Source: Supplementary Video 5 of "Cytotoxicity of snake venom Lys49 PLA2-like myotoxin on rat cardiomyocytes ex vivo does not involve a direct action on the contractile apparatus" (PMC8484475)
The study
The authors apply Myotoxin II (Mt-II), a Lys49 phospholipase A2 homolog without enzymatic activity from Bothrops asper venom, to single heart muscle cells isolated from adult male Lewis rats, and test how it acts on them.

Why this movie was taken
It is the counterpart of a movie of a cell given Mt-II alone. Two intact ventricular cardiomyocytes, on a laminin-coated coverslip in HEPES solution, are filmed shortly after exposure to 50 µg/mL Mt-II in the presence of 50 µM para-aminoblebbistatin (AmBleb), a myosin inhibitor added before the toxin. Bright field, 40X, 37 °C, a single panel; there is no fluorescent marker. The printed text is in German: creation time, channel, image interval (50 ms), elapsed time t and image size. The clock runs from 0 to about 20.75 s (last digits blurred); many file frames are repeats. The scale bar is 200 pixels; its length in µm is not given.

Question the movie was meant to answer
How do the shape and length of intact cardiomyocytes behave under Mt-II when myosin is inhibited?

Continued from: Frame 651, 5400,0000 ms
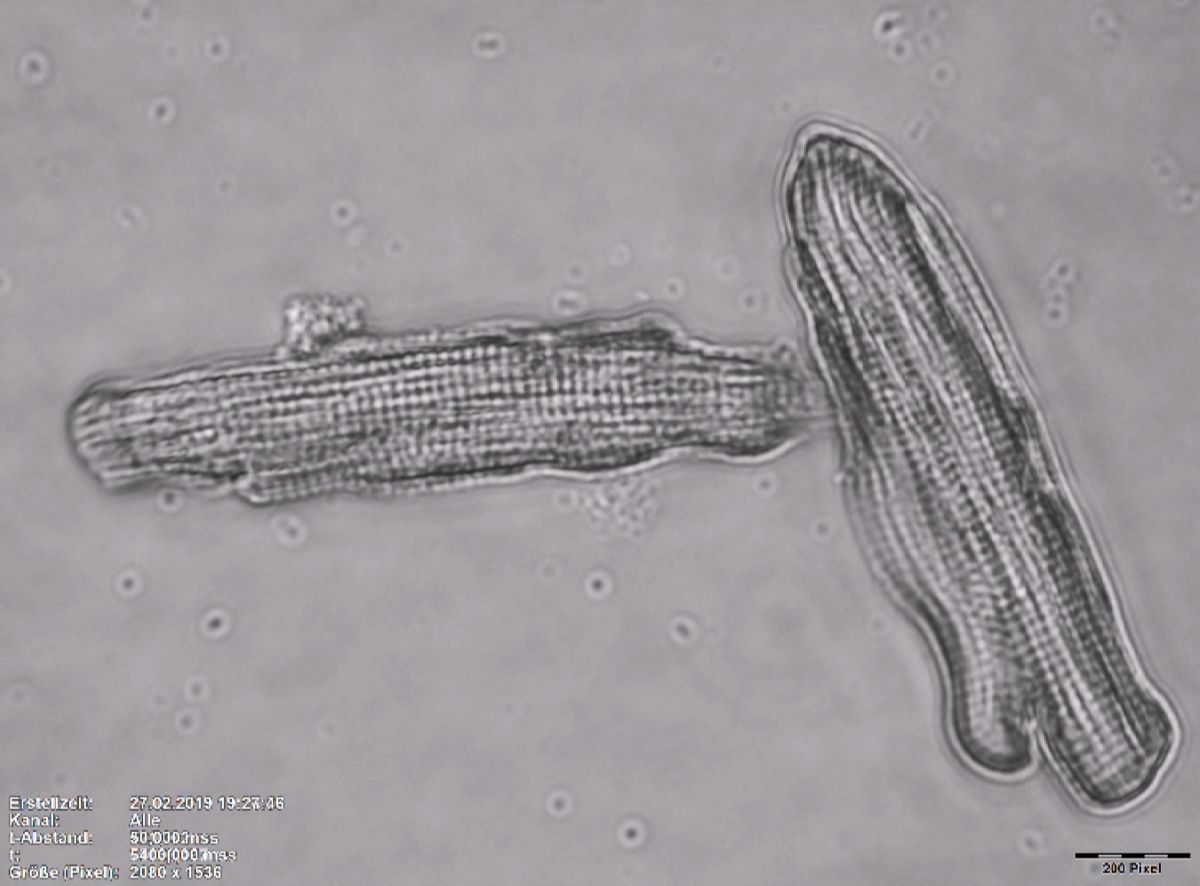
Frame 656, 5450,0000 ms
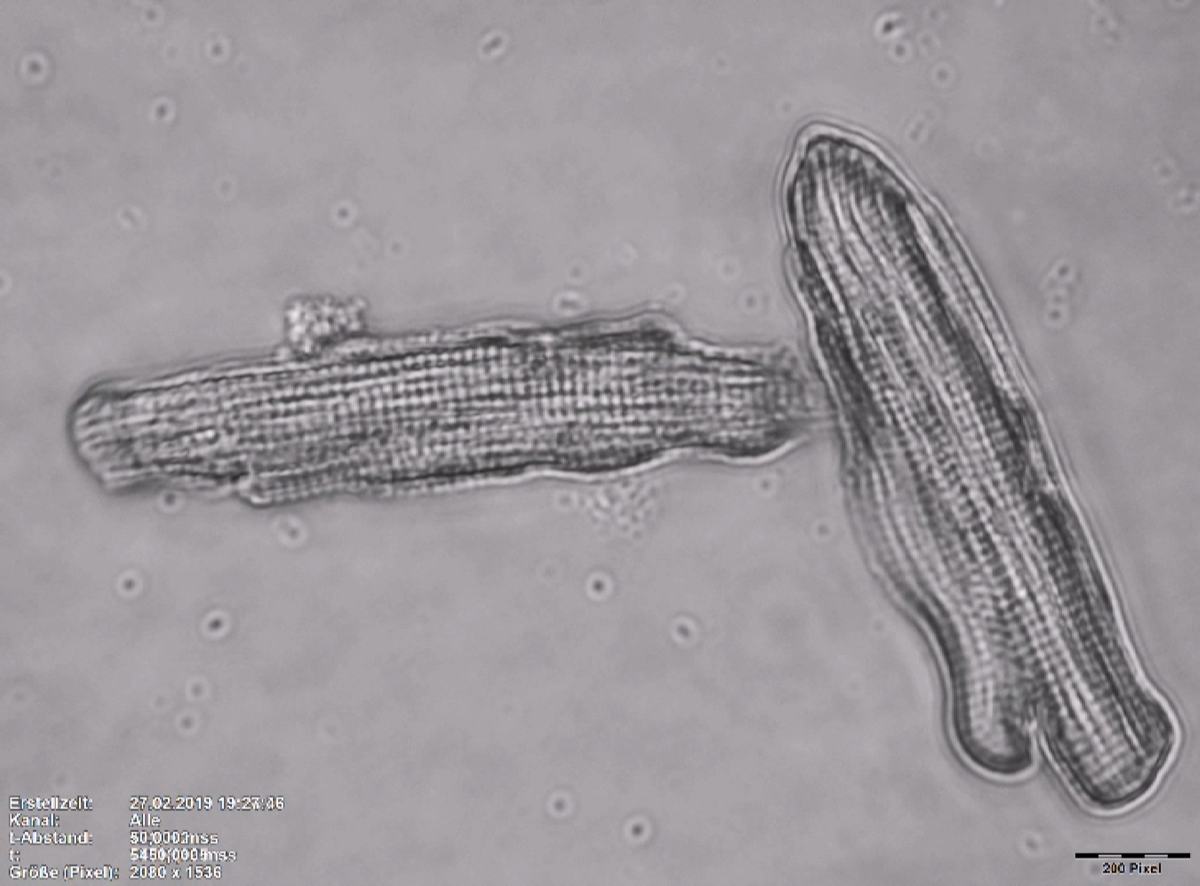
Neither cardiomyocyte moves enough to see over this 50 ms step. In the middle of the abutting cell the rows of striations stay in register, and the contact and the forked cell's cleft hold position. A shift of a tenth of a percent or so would be within what a slight change of focus can mimic, so the step says nothing about whether the slow shortening goes on. Small bath particles shift, so this is a new moment.

The sarcolemma along the abutting cell's flanks gives one more check. In cardiomyocytes generally, costameres tie the membrane to the outer Z-discs, so strong shortening throws it into regular scallops between them. Here the margin keeps the same gentle, irregular undulations, with no new scalloping or bleb, so these are probably part of the cell's resting shape and the shortening so far is too slight to fold the membrane.

This adds little beyond the longer intervals: it fits most myosin being held in a weak-binding state by AmBleb, but cannot show whether Mt-II has raised calcium.

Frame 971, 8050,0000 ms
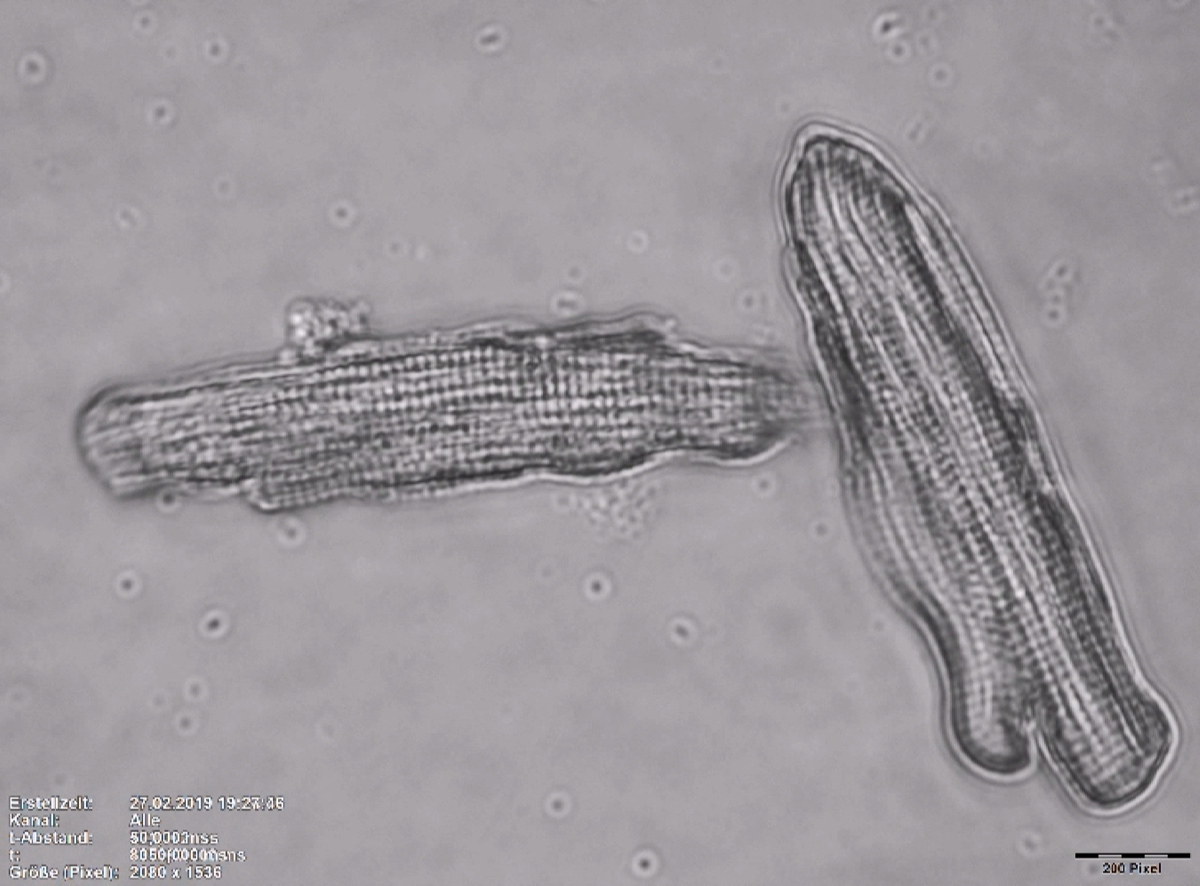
The abutting cell's slow shortening speeds up and becomes visible by eye. Over 2.6 s its striated length falls by about 2.7%. The free end moves inward by roughly 1.4% of cell length and the striations near the neighbour move back by about 1%, so the cell is contracting from both ends and not merely tilting or peeling at the free one. The sarcomeres shorten most in the middle, by about 4% against about 2% toward each end. The middle also widens by about 2%, as a contracting cell of constant volume should.

The free end swings slightly toward the stepped side and blurs a little, so it may also lift from the laminin. The fine processes at the other end still touch the neighbour's flank. The forked cell holds its length.

One explanation is weak contracture: calcium, possibly leaking through Mt-II-damaged sarcolemma, activates the few cross-bridges that escape AmBleb. Falling ATP and rigor bridges could do the same. The rise is far slower than a twitch, striations stay in register through the middle and no clear bleb appears, so this is not hypercontraction.

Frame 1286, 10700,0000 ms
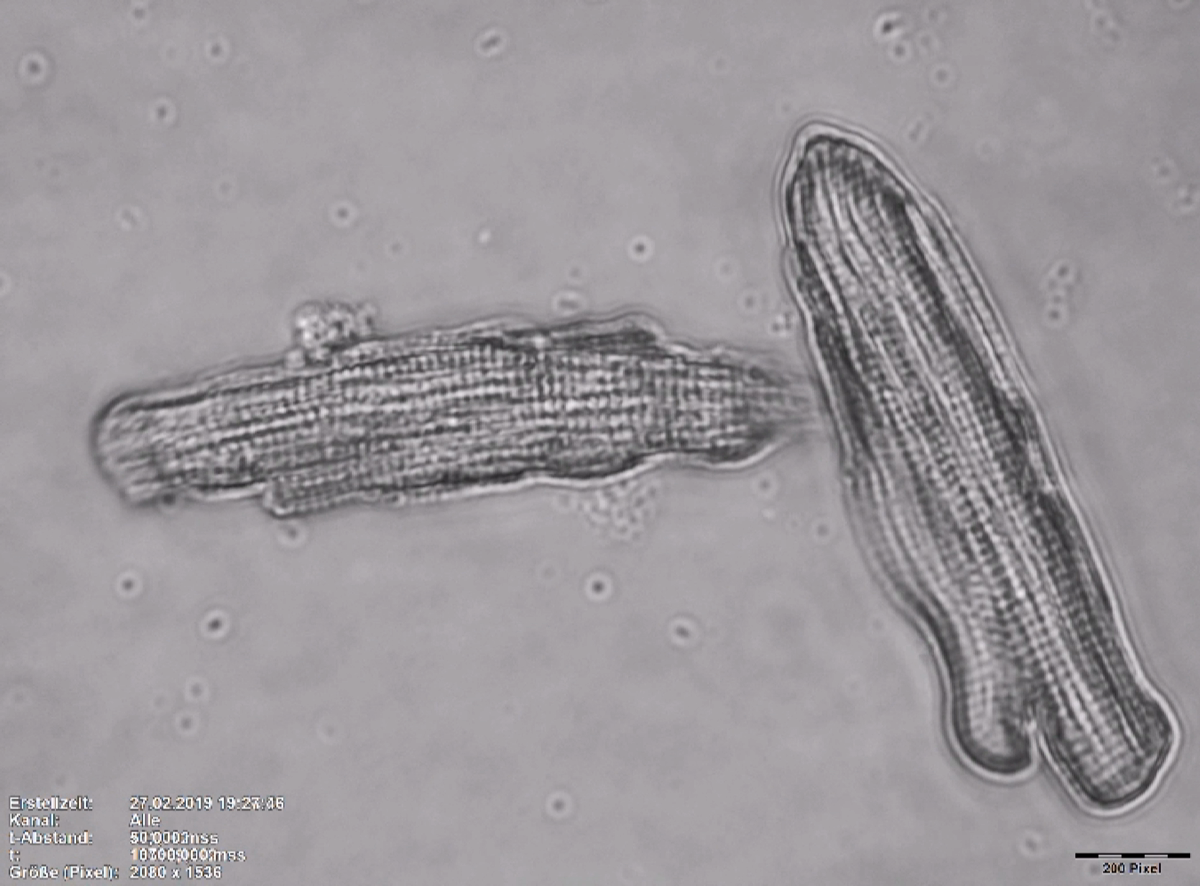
The abutting cell contracts faster, losing about another 4% of its striated length in 2.65 s. Its free end creeps inward by about 2% of cell length and the end facing the neighbour by a little less, steadily and without recoil. The middle sarcomeres still lead, shortening locally by 5 to 7% against 2 to 4% near the ends, and the middle of the cell thickens by a few percent. Shortening with widening marks force from the sarcomeres, not a cell shrinking by water loss. The free end also continues to swing toward the stepped side.

The fine processes at the contact still reach the neighbour's flank, so they are drawn out across a widening gap as the myofibrils behind them withdraw. They are probably held there by adhesion, and this end contracts against a tether.

A weak contracture fits best: calcium, perhaps leaking through Mt-II lesions, could activate the few cross-bridges that escape AmBleb. Falling ATP could instead promote rigor bridges; nothing here distinguishes these. Striations remain in register and no clear bleb appears, so there is no hypercontraction.

The forked cell stays still in the same bath, perhaps because its membrane is less damaged or its myosin better inhibited.

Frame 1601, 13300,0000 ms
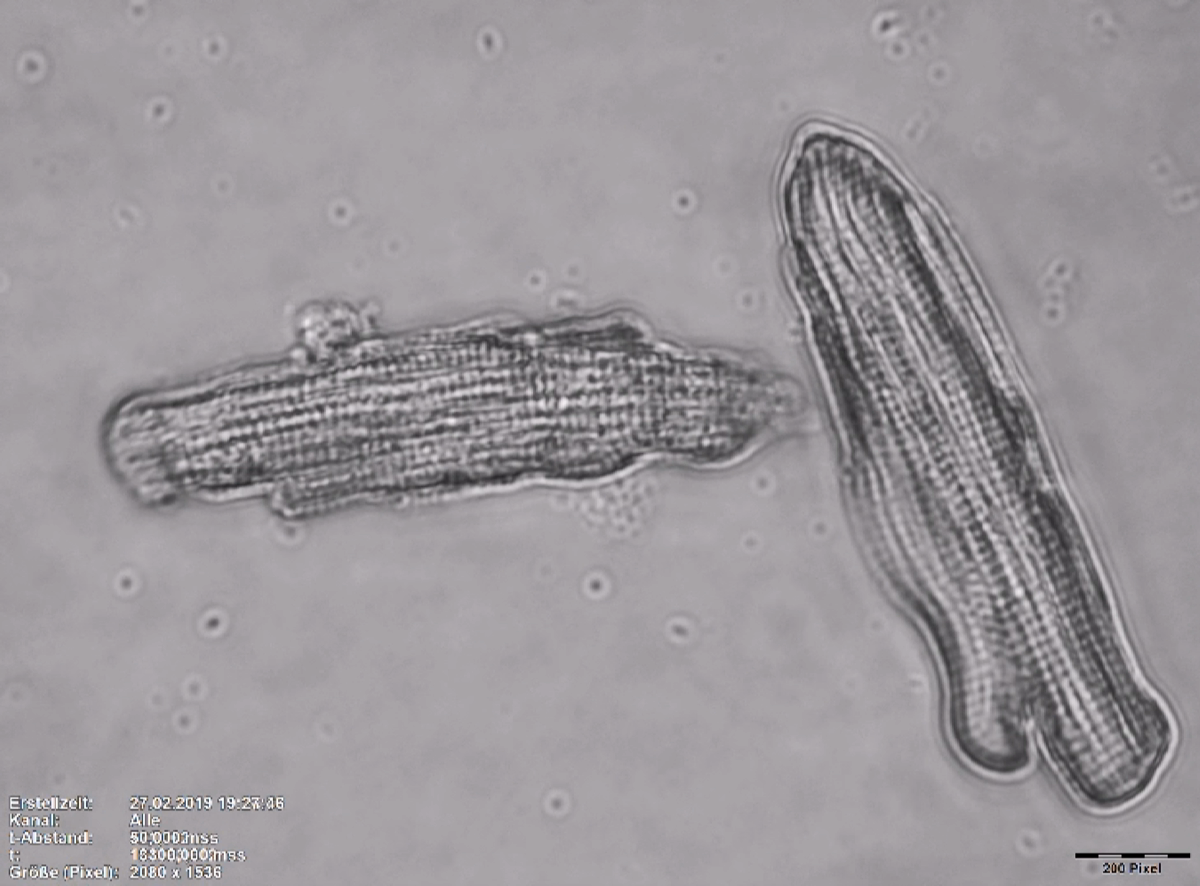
The abutting cell loses about another 4% of its striated length and its tip lets go of the neighbour. Until roughly 12 s the fine processes stay against the neighbour's flank while the myofibrils behind them withdraw. Then most of them release and draw back, and small rounded bodies appear at the tip. The cell does not snap back at that moment, so the tether was not what limited its length.

Both ends move inward, the tip by nearly 2% of cell length and the free end by about 1.5%. The shortening has shifted: sarcomeres in the middle and in the half facing the neighbour shorten by about 3 to 6%, while the outermost part of the free half shortens by only about 1% and is mostly carried along. The striations behind the tip turn granular. Probably the myofibrils are pulling away from slack sarcolemma, or from membrane stretched and torn at the contact, which rounds up into lobes; a tilting tip could contribute.

Calcium entering through Mt-II lesions could explain an activation that spreads through the cell, with some myosin escaping AmBleb, but rigor remains possible. Striations persist through the middle, so this is not hypercontraction. The forked cell keeps its length and cleft.

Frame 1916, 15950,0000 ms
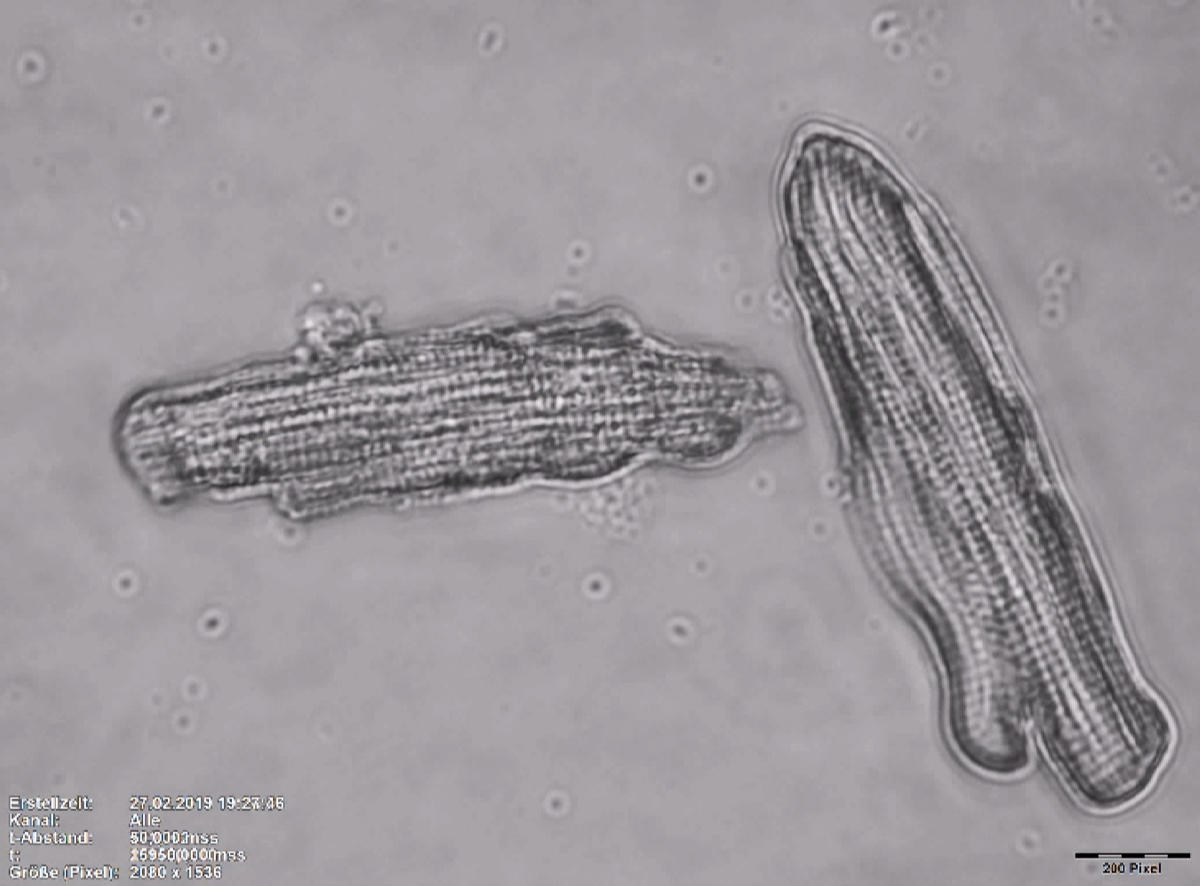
The abutting cardiomyocyte shortens by about another 3%, and the activity moves outward to its ends. Sarcomeres near the free end and near the tip now shorten by about 4 to 7%, while those in the middle, which led earlier, shorten by only about 2% as they near a plateau. The contraction therefore began in the middle and spread toward both ends over several seconds, far too slowly for an ordinary calcium wave. A slow spread of leaking calcium, of ATP loss, or later release of tethered ends could each cause this.

Both ends move inward by 1.5 to 2% of cell length. At the tip, clear rounded lobes and a short process become distinct as focus sharpens, and they withdraw by about 2%, at least as far as the striated mass behind them. They are therefore pulled along by the cell, not left behind, and fit slack sarcolemma still tethered to the myofibrils. Pressure from swelling could also contribute. The free end begins to swing back from the stepped side.

Steady shortening suggests sustained cross-bridge activity despite AmBleb, from residual calcium-activated myosin or perhaps rigor. Surviving striations argue against hypercontraction. The forked cell still keeps its length and cleft.

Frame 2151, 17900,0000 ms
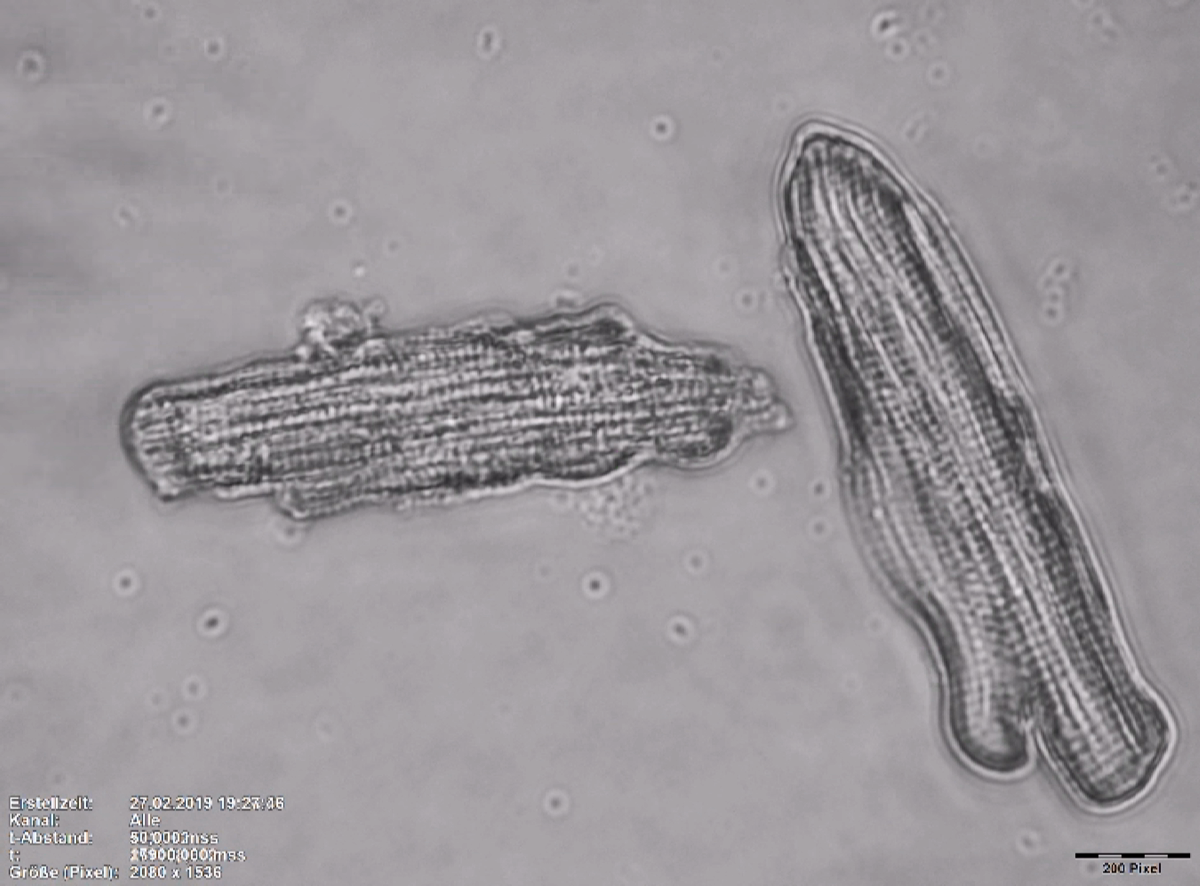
The abutting cardiomyocyte keeps contracting slowly, but now almost only near its ends. The striated length falls by about another 1.5%. Sarcomeres in the outer parts of the cell shorten by about 4 to 5% while those through the middle change by less than 1%. The middle third has levelled off about 16% shorter than when first seen clearly, so the slowing comes from regions finishing, not from the whole cell relaxing.

The free end draws in by a little over 1% of cell length without recoil and continues to swing back from the stepped side. At the end facing the neighbour the clear lobes retreat by about 1.5%, somewhat more than the striated mass behind them, and do not enlarge. They are being gathered in by the contracting cell, so swelling pressure is less likely to be their main cause than slack, tethered membrane.

A plateau well short of collapse is expected if few cross-bridges cycle and the elastic load grows as the sarcomeres shorten. Calcium leak through Mt-II lesions or rigor could both sustain this. Striations persist through the middle, and the forked cell keeps its length and cleft.

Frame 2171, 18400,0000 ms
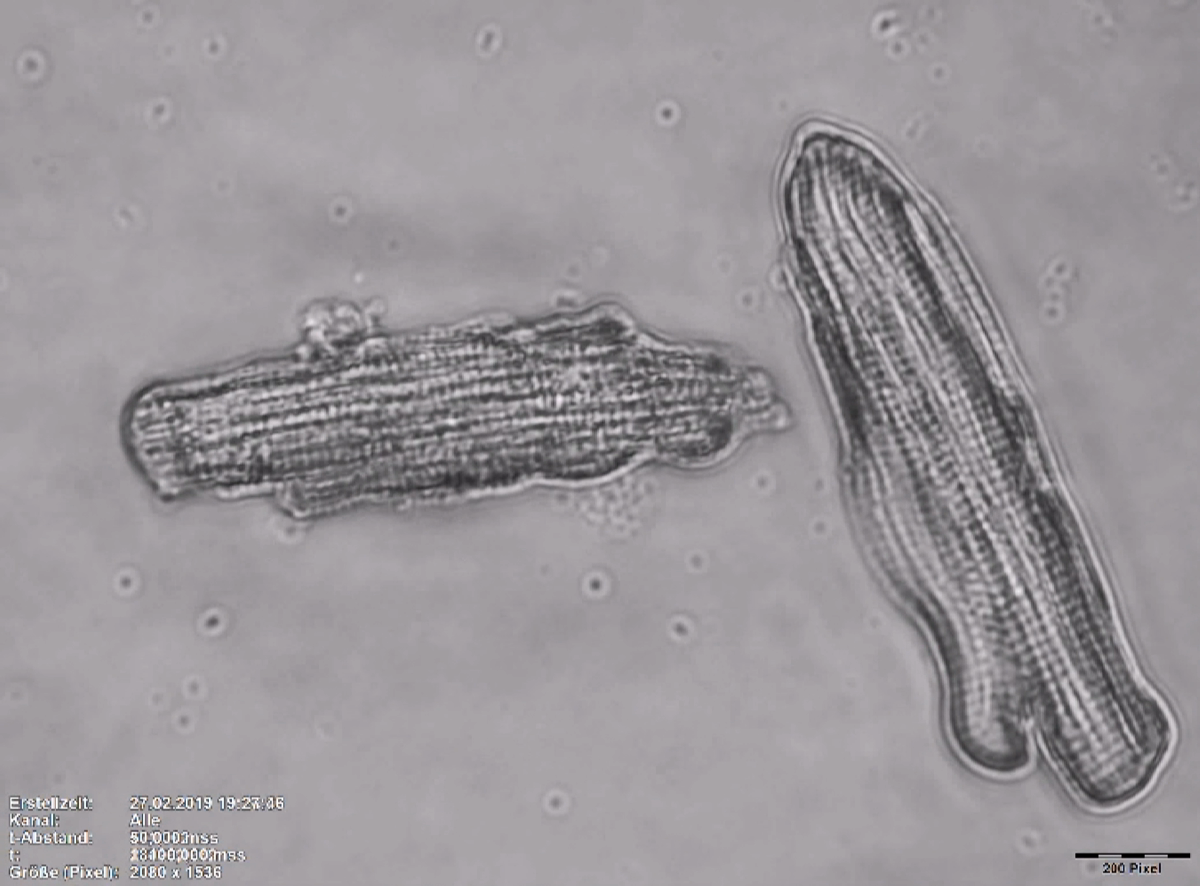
The abutting cardiomyocyte holds its partly shortened length over this step, which is only about 0.2 s because the blended clock digits most likely read 18,100 ms. Its free end, the step in its flank and the lobes at the opposite tip stay in place, while bath particles drift. At the recent pace the whole cell would lose only about a tenth of a percent of its length, too little to see, so the slow contraction may simply be continuing.

The lack of recoil is informative: a shortened cell normally relengthens as compressed titin and other elastic elements push back, so something probably still opposes them. A few calcium-activated cross-bridges escaping AmBleb, or rigor bridges, would both do this. Neither a twitch nor a contraction band is superimposed, so any calcium rise is either steady or too poorly coupled to force to show as a wave. The lobes do not enlarge, and the forked cell remains relaxed.

